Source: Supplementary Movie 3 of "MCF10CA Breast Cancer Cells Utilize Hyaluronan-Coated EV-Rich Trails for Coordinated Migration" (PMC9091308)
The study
The authors compare two human breast cell lines of the MCF10 series, the non-malignant MCF10A and the malignant MCF10CA, for production of hyaluronan (a large sugar polymer of the extracellular matrix), release of extracellular vesicles and migration. They use live confocal imaging, electron microscopy, cell tracking and tumours grown on chick egg membranes.

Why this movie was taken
It is part of the live imaging that follows single-cell motion and pericellular hyaluronan at the same time. It shows live MCF10CA cells in culture; the caption mentions no treatment. Red is fHABC, a fluorescent probe that binds hyaluronan; blue is NucBlue, a DNA label marking nuclei. Cell bodies and membranes have no label of their own. Single panel, confocal microscope, one frame every 60 s for about 100 min, played at 7 frames/s. No clock or scale bar is visible in the first and last frames, and the scale is not stated.

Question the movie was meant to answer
How do the individual cells move over time, relative to each other and to the hyaluronan around them, and does the hyaluronan signal change as they move?

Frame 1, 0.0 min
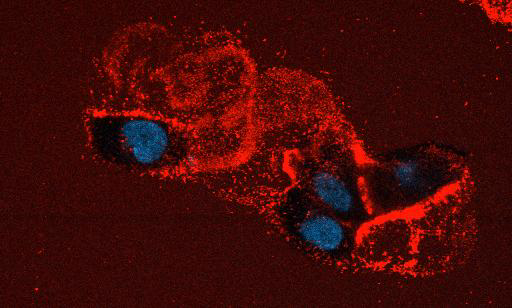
These malignant breast epithelial cells build their hyaluronan at the surface: in mammalian cells generally, hyaluronan synthases in the plasma membrane polymerise the sugar chain and extrude it outward, where it stays tethered to the synthase or to receptors such as CD44, or is shed. The resulting hydrated coat can loosen adhesion and ease migration, so the movie asks whether each cell carries its coat along, leaves it behind, or moves through material already deposited.

At the start, one cell lies apart from a group of three whose nuclei are visible. The cell bodies exclude the fHABC probe and stand out dark against its faint signal in the medium, so the hyaluronan detected here is mainly extracellular. It is concentrated in thick seams between grouped cells and along their margins, suggesting that polymer is trapped or retained at the contacts. The third cell's nucleus is dim, probably because it sits partly out of the focal plane.

Between and beside the cells, broad swirls and speckled sheets of hyaluronan enclose no visible nucleus. They could be matrix left on the substrate by earlier movement, or coat on thin lamellae or on cells whose nuclei are out of focus. The scattered puncta may be shed fragments or hyaluronan-coated vesicles. Motion over the coming frames should help separate these possibilities.

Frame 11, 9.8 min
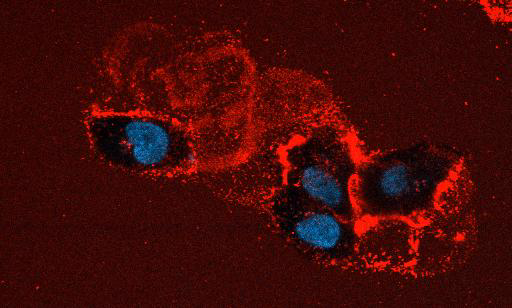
The grouped cells are reshaping against one another and remodelling the hyaluronan between them, and the upper cell is already moving toward the isolated cell, which barely moves. The upper nucleus shifts by about a quarter of its length that way, and the cell spreads into the speckled area above it with hyaluronan lining its advancing edge.

The third cell's lower seam, continuous until about 3 min, is interrupted by 5 min as its dark body bulges through. The seam's remnants then bend and thicken into clumps, suggesting the coat is a deformable layer that cell edges can push aside or tear. The seam toward its neighbour becomes a hollow loop, perhaps coat on two facing membranes with a narrow space opening between them. A loose hyaluronan clump without a nucleus drifts across the speckles below the third cell from about 5 min, so some material is free in the medium.

The broad swirls keep their shape and position, favouring matrix anchored to the substrate or very still lamellae over coat carried by moving cells. They dim as the third nucleus becomes clearer, so a slight upward focal shift could explain both, as well as some of the apparent spreading; it would not by itself show hyaluronan loss.

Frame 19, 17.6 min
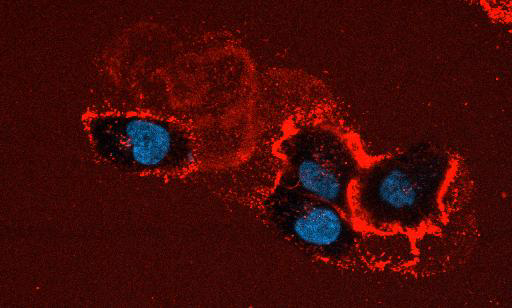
The third cell is becoming enclosed by a nearly continuous hyaluronan wall, along its neighbours and along its lower and outer flanks, while its free upper edge stays largely bare. Its lower seam fills in by about 13 min and joins the hollow loop beside its neighbour, and the clumps and loops along its outer flank gather into a smoother band by 17.6 min. The earlier gap was therefore no lasting tear. The third nucleus meanwhile moves away from the bare edge toward the lower wall. Cell edges may be compacting existing polymer, with new synthesis possibly adding to it, but the blurred inner border and clearer nucleus also fit a focal plane now cutting a sloping coat.

The upper cell of the pair pushes its bright cap slightly outward, so hyaluronan appears to move with that edge. A faint seam sharpens between the pair. The few puncta over the nuclei could be coat on the upper or lower surface, or internalised hyaluronan.

The isolated cell stays in place, and the nearby swirls fade without moving, again probably at least partly from focus.

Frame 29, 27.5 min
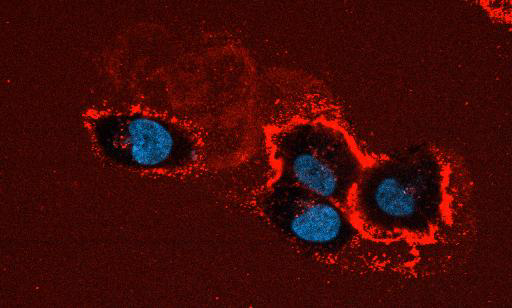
The upper cell of the pair is expanding toward its free side, and its hyaluronan gathers into a rim at that edge. Its dark body widens toward the isolated cell, the bordering seam moves out with it, and the patchy top margin joins into a nearly continuous band by about 24 min. Its nucleus shifts only slightly the same way, so this is mostly spreading rather than translocation. The speckles beyond the rim stay roughly in place, suggesting a mobile coat at the edge and a less mobile deposit outside it.

The third cell bulges downward: its nucleus moves that way and its lower wall bows outward, looking thinner and partly double by 27.5 min. The wall is probably stretched or pushed by the cell, although focus could alter its apparent thickness. The outer seam below breaks into puncta, perhaps as strands fragment or leave the focal plane.

The isolated cell's upper coat also becomes more punctate although the cell scarcely moves, so coat rearrangement does not require migration. The swirls keep fading in place.

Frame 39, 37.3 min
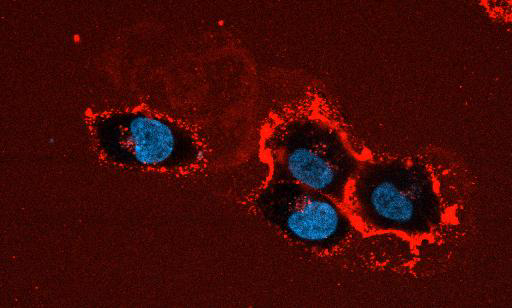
The third cell is pulling back from its walls, and its hyaluronan only partly follows. The lower bulge reverses: the bowed, partly double wall draws up and merges by about 29-30 min into a thick, angular seam, as if slackened polymer were bunching where cell tension had eased. On the outer flank, the continuous band separates into a piece that stays near the inward-moving cell edge and a bright clump left farther out. This suggests part of the coat is anchored to the substrate or to thin processes. The free upper edge gains scattered puncta.

The upper cell shifts toward the isolated cell, its nucleus and left rim moving together, while its opposite rim draws inward and thins. Its top band loosens into a clumpy tuft, so the earlier compact rim was transient.

Puncta beside the lower cell's nucleus become denser. Their juxtanuclear clustering fits internalised hyaluronan, although surface coat above the cell remains possible. The isolated cell hardly moves.

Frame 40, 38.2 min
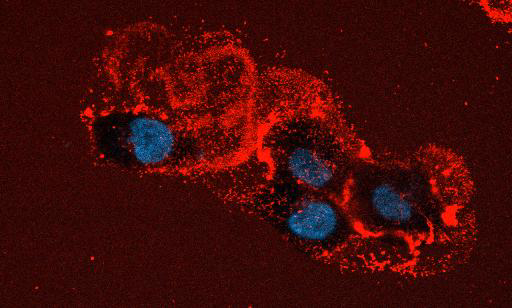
The cells have hardly moved in this minute; the plane imaged has probably dropped abruptly toward the substrate, exposing hyaluronan already there. The swirls return all at once in their old positions while the nuclei stay put and dim, which is too fast and too widespread for new synthesis.

At this level, speckled sheets with smooth, convex outer margins lie beside the isolated cell, above the upper cell and around the third cell. The third cell's sheet now covers ground that its probe-excluding outer tip occupied at the start, so this part is probably a footprint uncovered as the tip withdrew. In a companion movie of this study, MCF10CA cells leave similar speckled, nucleus-free trails behind them, while a thin cell front excludes the probe. This favours hyaluronan left on the substrate over coat on spread lamellae, although coated retraction fibres remain possible without a membrane label. The sheet beside the isolated cell reaches the upper cell's rim, which shows a shared coated patch but not yet cell contact.

The thick rims and clumps persist in both planes, so they probably stand taller than the sheets. The lower cell's juxtanuclear puncta fade, placing them higher up, whereas new puncta over the upper nucleus probably lie beneath the cell. The earlier fading of the swirls was therefore mainly focal drift, and the third cell's outer clump lies within its sheet.

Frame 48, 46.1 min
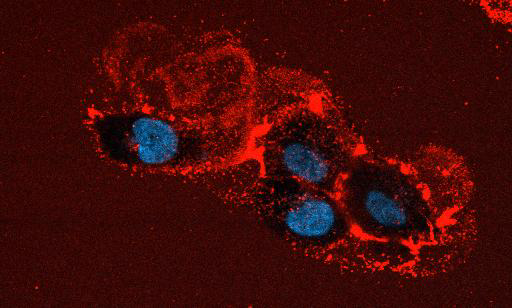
The third cell is tightening into a spindle, and hyaluronan is gathering along its previously bare upper edge. A small clump appears there by about 41 min, grows, and is joined by others along the shoulder by 46 min. Its nucleus shifts toward the lower cell while the outer edge withdraws, so the bare, probably leading edge of the start is turning into a coated rear; the cell has probably reversed its direction. The bright clump on the outer flank draws out into a strand aimed at the cell's tapered end. That shape suggests polymer under tension and still attached to the cell.

The upper cell's nucleus edges toward the isolated cell. The seam at their meeting point thickens and forks, and its loose top tuft condenses into one clump. Local compaction of existing coat probably explains these changes better than new synthesis, although a rising focal plane would also favour tall clumps over the sheets, which are again fading in place.

The isolated cell's nucleus moves slightly toward the group. The notch it has carried since the start, with hyaluronan puncta beside it, remains, perhaps because a juxtanuclear compartment holding internalised polymer indents the nucleus.

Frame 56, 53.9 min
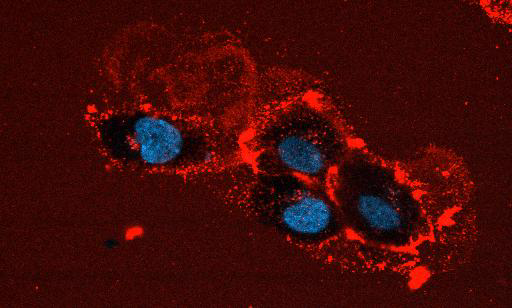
The group and the isolated cell are edging toward each other, and the coat at their meeting point is being compacted. The three grouped nuclei shift slightly toward the isolated cell and its notched nucleus shifts toward them, while the swirls stay fixed, so this is not stage drift. The forked seam there shortens into a dense clump by about 50 min and travels with the upper cell's edge.

The third cell's spindle shape relaxes into a fuller oval. The clumps facing its neighbours join into a smooth, narrow loop, and the seam between the pair becomes sharper, fitting polymer pressed between adjoining membranes. Its lower wall thins and breaks up, although the swirls' renewed fading suggests a rising focal plane contributes.

From about 48 min, two hyaluronan-rich clumps enter one after the other from below, the first with a small probe-excluding body beside it. They carry no nucleus and outpace the cells; the second reaches the margin of the third cell's sheet. They may be drifting cell fragments or shed matrix, or tips of a cell outside the plane.

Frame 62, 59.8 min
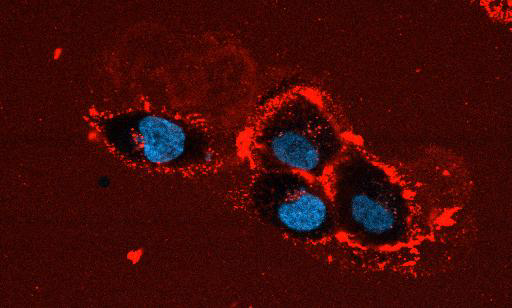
The third cell is drawing inward and closing hyaluronan around its body. Its nucleus and outer edge shift toward the lower cell, and its fragmented lower wall rejoins by about 59-60 min into a continuous band that runs out along the sheet to the outer clump. The seam between the pair and the loop beside the third cell meet at the three-cell junction, where polymer is probably trapped between adjoining cells. The upper cell's top clump spreads into a broader arc. The swirls' renewed fading suggests a rising focal plane adds to this sharpening.

The approach to the isolated cell quickens, with the upper cell carrying the dense clump at their contact and moving slightly away from its two partners.

The clumps from below are loose material, probably carried by medium flow: several travel roughly the same way, and the dark body separates from its companion, which makes an out-of-plane cell unlikely. One crosses the third cell's sheet and overlaps the outer strand until it can no longer be told apart from it, though the strand is not enlarged afterwards. Another passes the isolated cell's far end without clearly slowing.

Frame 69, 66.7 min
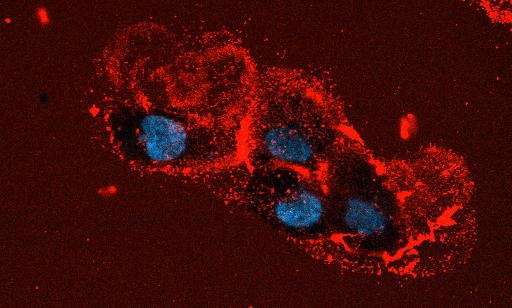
The upper cell keeps moving toward the isolated cell and away from its partners, while the third cell closes on the lower one. The sudden return of the hyaluronan sheets in the last minute is probably another drop of the imaged plane toward the substrate, since they reappear in place as the nuclei dim.

Before that, the third cell's tip rounds back and hyaluronan clumps fill the space beside the upper cell. The seam facing its neighbours swells into a speckled, lens-shaped pocket by about 63 min, probably polymer held between separating membranes. The isolated cell's trailing edge pulls in toward the group and leaves a hyaluronan clump in place behind it, a small version of what happens behind the third cell.

At the lower level, a thick, upright seam now lies between the isolated and upper cells and joins the isolated cell's coated margin, so the two cells meet at this hyaluronan, whether or not their membranes touch. The third cell's lower band, continuous out to the outer clump until the drop, is interrupted beneath the body at this level, probably because that part stands higher.

The loose clump that overlapped the third cell's outer strand reappears beyond it and drifts off, and the one at the isolated cell also leaves, so neither is captured.

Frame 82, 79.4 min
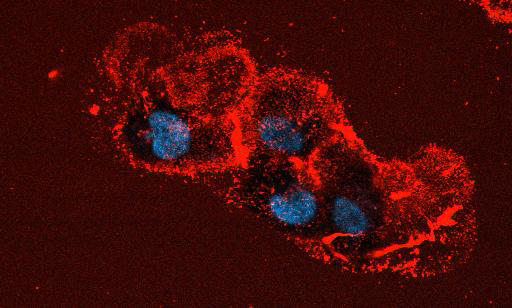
The third cell is pulling its body into the group and uncovering the last of its speckled hyaluronan sheet, which stays spread behind it. Its nucleus moves toward the lower cell about as far as the upper nucleus moves toward the isolated cell, roughly a third of a nuclear length. The strand crossing the sheet keeps its outer end fixed, while its inner part straightens and lengthens toward the retreating body. This strand is the outer part of the lower wall that was continuous at 60-66 min, so some of the lengthening is probably wall settling toward the substrate as the body leaves it. The straightening fits a cable under tension, anchored in the sheet and still attached to the cell.

Where the third cell meets the upper cell, scattered hyaluronan resolves by about 72.5 min into an oblique seam from the outer rim to the three-cell junction. A temporarily higher focal plane sharpens it, but it remains recognisable when the sheets return by 77.5 min, so polymer is probably being pressed into a real contact.

The upper and isolated cells now sit partly over ground that was speckled ahead of them. Puncta become denser over both nuclei in this low plane, so much of that polymer probably lies beneath the cells. Their shared seam shifts with the contact. The loose clumps drift past without lasting attachment.

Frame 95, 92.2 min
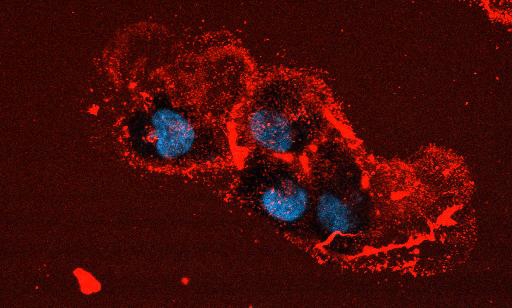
The third cell keeps drawing its body into the group while its hyaluronan-coated sheet stays spread behind. Its nucleus shifts farthest of the four, yet the sheet's outer margin and the strand's outer end hold still, and the strand reaches inward until it nearly meets the bent seam beneath the nucleus. An anchored cable pulled out by the body would do this; so would a wall left lying on the substrate as the body slides off it. At the body's trailing edge, diffuse hyaluronan condenses from about 83 min into a compact clump that moves inward with it, so part of the coat is carried while part stays.

All three grouped nuclei move toward the isolated cell, whose nucleus shifts slightly toward them. Their shared seam moves with the contact and its lower end thickens into a wedge, probably from compaction. The upper cell's marginal clump disperses by about 86 min. Puncta are now densest over the upper and isolated nuclei, fitting cells that have advanced onto hyaluronan already on the substrate. The seam between the pair sharpens at the end, but the sheets fade slightly, so a rising focal plane probably contributes.

The lower nucleus shows a clearer indentation beside puncta, resembling the isolated cell's. In both, an internal compartment holding hyaluronan is possible but unproven.

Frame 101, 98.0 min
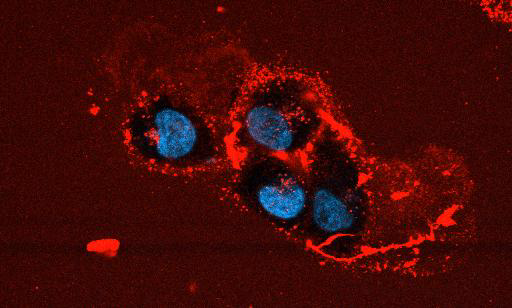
The third cell's hyaluronan cable again spans the gap from its fixed outer anchor to its retracting body. The strand's inner end passes below the bent seam beneath the nucleus and joins it by about 94-95 min, forming a continuous fork while the sheets are still bright, so the focal change that follows did not create the link. As the same wall was continuous at 60-66 min, this is probably a connection restored, or returned to the plane, and not a new strand. The third nucleus moves at about half its earlier rate, and the group and isolated cell close more slowly.

The sheets fade together from about 96 to 98 min as the nuclei sharpen, so the plane has probably risen and hyaluronan was not lost. Higher up, the isolated cell's body has a sparse, punctate coat and stands apart from the thick seam, which stays with the upper cell's edge. Most puncta over the upper and isolated nuclei disappear with this rise, so they probably lay beneath the cells. Those in the isolated nucleus's notch and beside the upper and lower nuclei stay distinct at the level of the nuclei, which fits internalised hyaluronan better.

A large loose clump without a nucleus tumbles as it drifts upward, suggesting that it is unattached.

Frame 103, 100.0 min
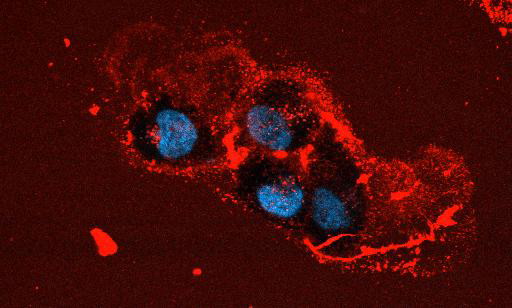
The cells move little in these last two minutes, at about their recent slow pace. The hyaluronan sheets return partly and in place, mostly in the final minute, probably because the imaged plane has begun to drop again, without new polymer being made. This supports reading their fading just before as focal and not as loss. The third cell's forked cable stays joined through both focal shifts, so the link is probably real, with its outer anchor still fixed in the sheet.

The isolated cell's sparse lower coat becomes a speckled band running toward the group's seam, so its taller body stands apart while hyaluronan bridges the ground between; without a membrane label, contact of thin margins cannot be confirmed. The puncta in its nuclear notch persist, lying in the same plane as the nuclear outline and surrounded by dark cytoplasm. This fits an internal compartment better than surface coat, though it remains unproven.

The large loose clump rotates with little net displacement, as unattached material would.

Overall, hyaluronan here is partly carried and compacted with moving contacts, and partly left in speckled sheets and a cable as bodies withdraw.

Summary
MCF10CA cells carry hyaluronan as a remodelled, unevenly anchored surface coat and leave part of it behind. Polymer at contacts and raised edges bends, compacts and moves with the cells, while speckled sheets hold position near the substrate. At 0 min, one cell lies apart from three grouped cells with thick seams between them. Over 5-37 min the third cell bulges, then pulls back, and its wall bows, breaks and rejoins. The upper and apart nuclei approach throughout, at first almost wholly by the upper cell's movement, with the apart cell contributing more from about 40 min; by 100 min their distance has roughly halved, and a dense seam has travelled with their contact. The third cell withdraws from its outer ground, mainly between about 35 and 75 min, and a speckled sheet is left there. Its lower wall, continuous with an outer clump by 60 min, becomes a cable as the body leaves, interrupted in the lower plane from about 67 min and joined as a fork by about 95 min. The sheets' fading and abrupt returns near 38 and 66 min, and partial return at 100 min, probably reflect focal shifts, since their pattern reappears in place. Loose, nucleus-free clumps drift past from about 5 min, more often after 48 min, without being captured.

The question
The movie answers this partly. Motion is slow and unequal: the upper and third nuclei shift nearly two nuclear lengths, the lower just over one and the apart cell about two thirds (compare 0 and 100 min). The third nucleus closes on the lower one, halving their distance, while the upper and lower nuclei move farther apart. Hyaluronan distribution clearly changes: seams travel and compact at the upper cell's leading contact (53.9, 79.4 and 100 min), whereas sheet and cable anchor stay behind the third cell (79.4 and 100 min). A clump also remains as the apart cell's rear withdraws from about 62 min. Changes in total hyaluronan cannot be judged because focus varies. Nor can one untreated field show whether the coat drives motion.

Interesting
1. The third cell's cable runs from a fixed outer anchor to its retracting body and straightens as the body leaves. It begins as the cell's lower wall, so it could be a tensioned hyaluronan tether, the coat of a retraction fibre, or wall laid down on the substrate. I am fairly confident of the attachment, not of the tension. Cutting it with a laser, with membrane and actin labels, would test for recoil; local hyaluronidase would test whether hyaluronan bears load.

2. The third cell's sheet lies partly where its probe-excluding body stood at 0 min, and its initially bare edge becomes its coated rear, so the cell has probably reversed direction and left a hyaluronan footprint. The upper cell meanwhile advances over ground that was already speckled. A companion movie shows MCF10CA cells leaving similar trails, and in gastric cancer cells hyaluronan-coated vesicles attach to the substrate around cells (PMC6468717). I therefore favour deposited matrix, vesicles or coated retraction fibres over spread lamellae. Membrane-labelled z-stacks, or checking what remains after gentle cell removal, would separate these.

3. Hyaluronan puncta sit in the apart cell's nuclear notch, which is present from the start and still there at 100 min. They may lie in an internal compartment that indents the nucleus; confidence is low to moderate. Puncta directly over the nuclei behave differently, appearing mainly when the plane drops, so they are probably under the cells. Because fHABC was outside, uptake could be tested with z-stacks, endosome or lysosome markers, surface hyaluronidase and endocytosis or CD44 blockade.

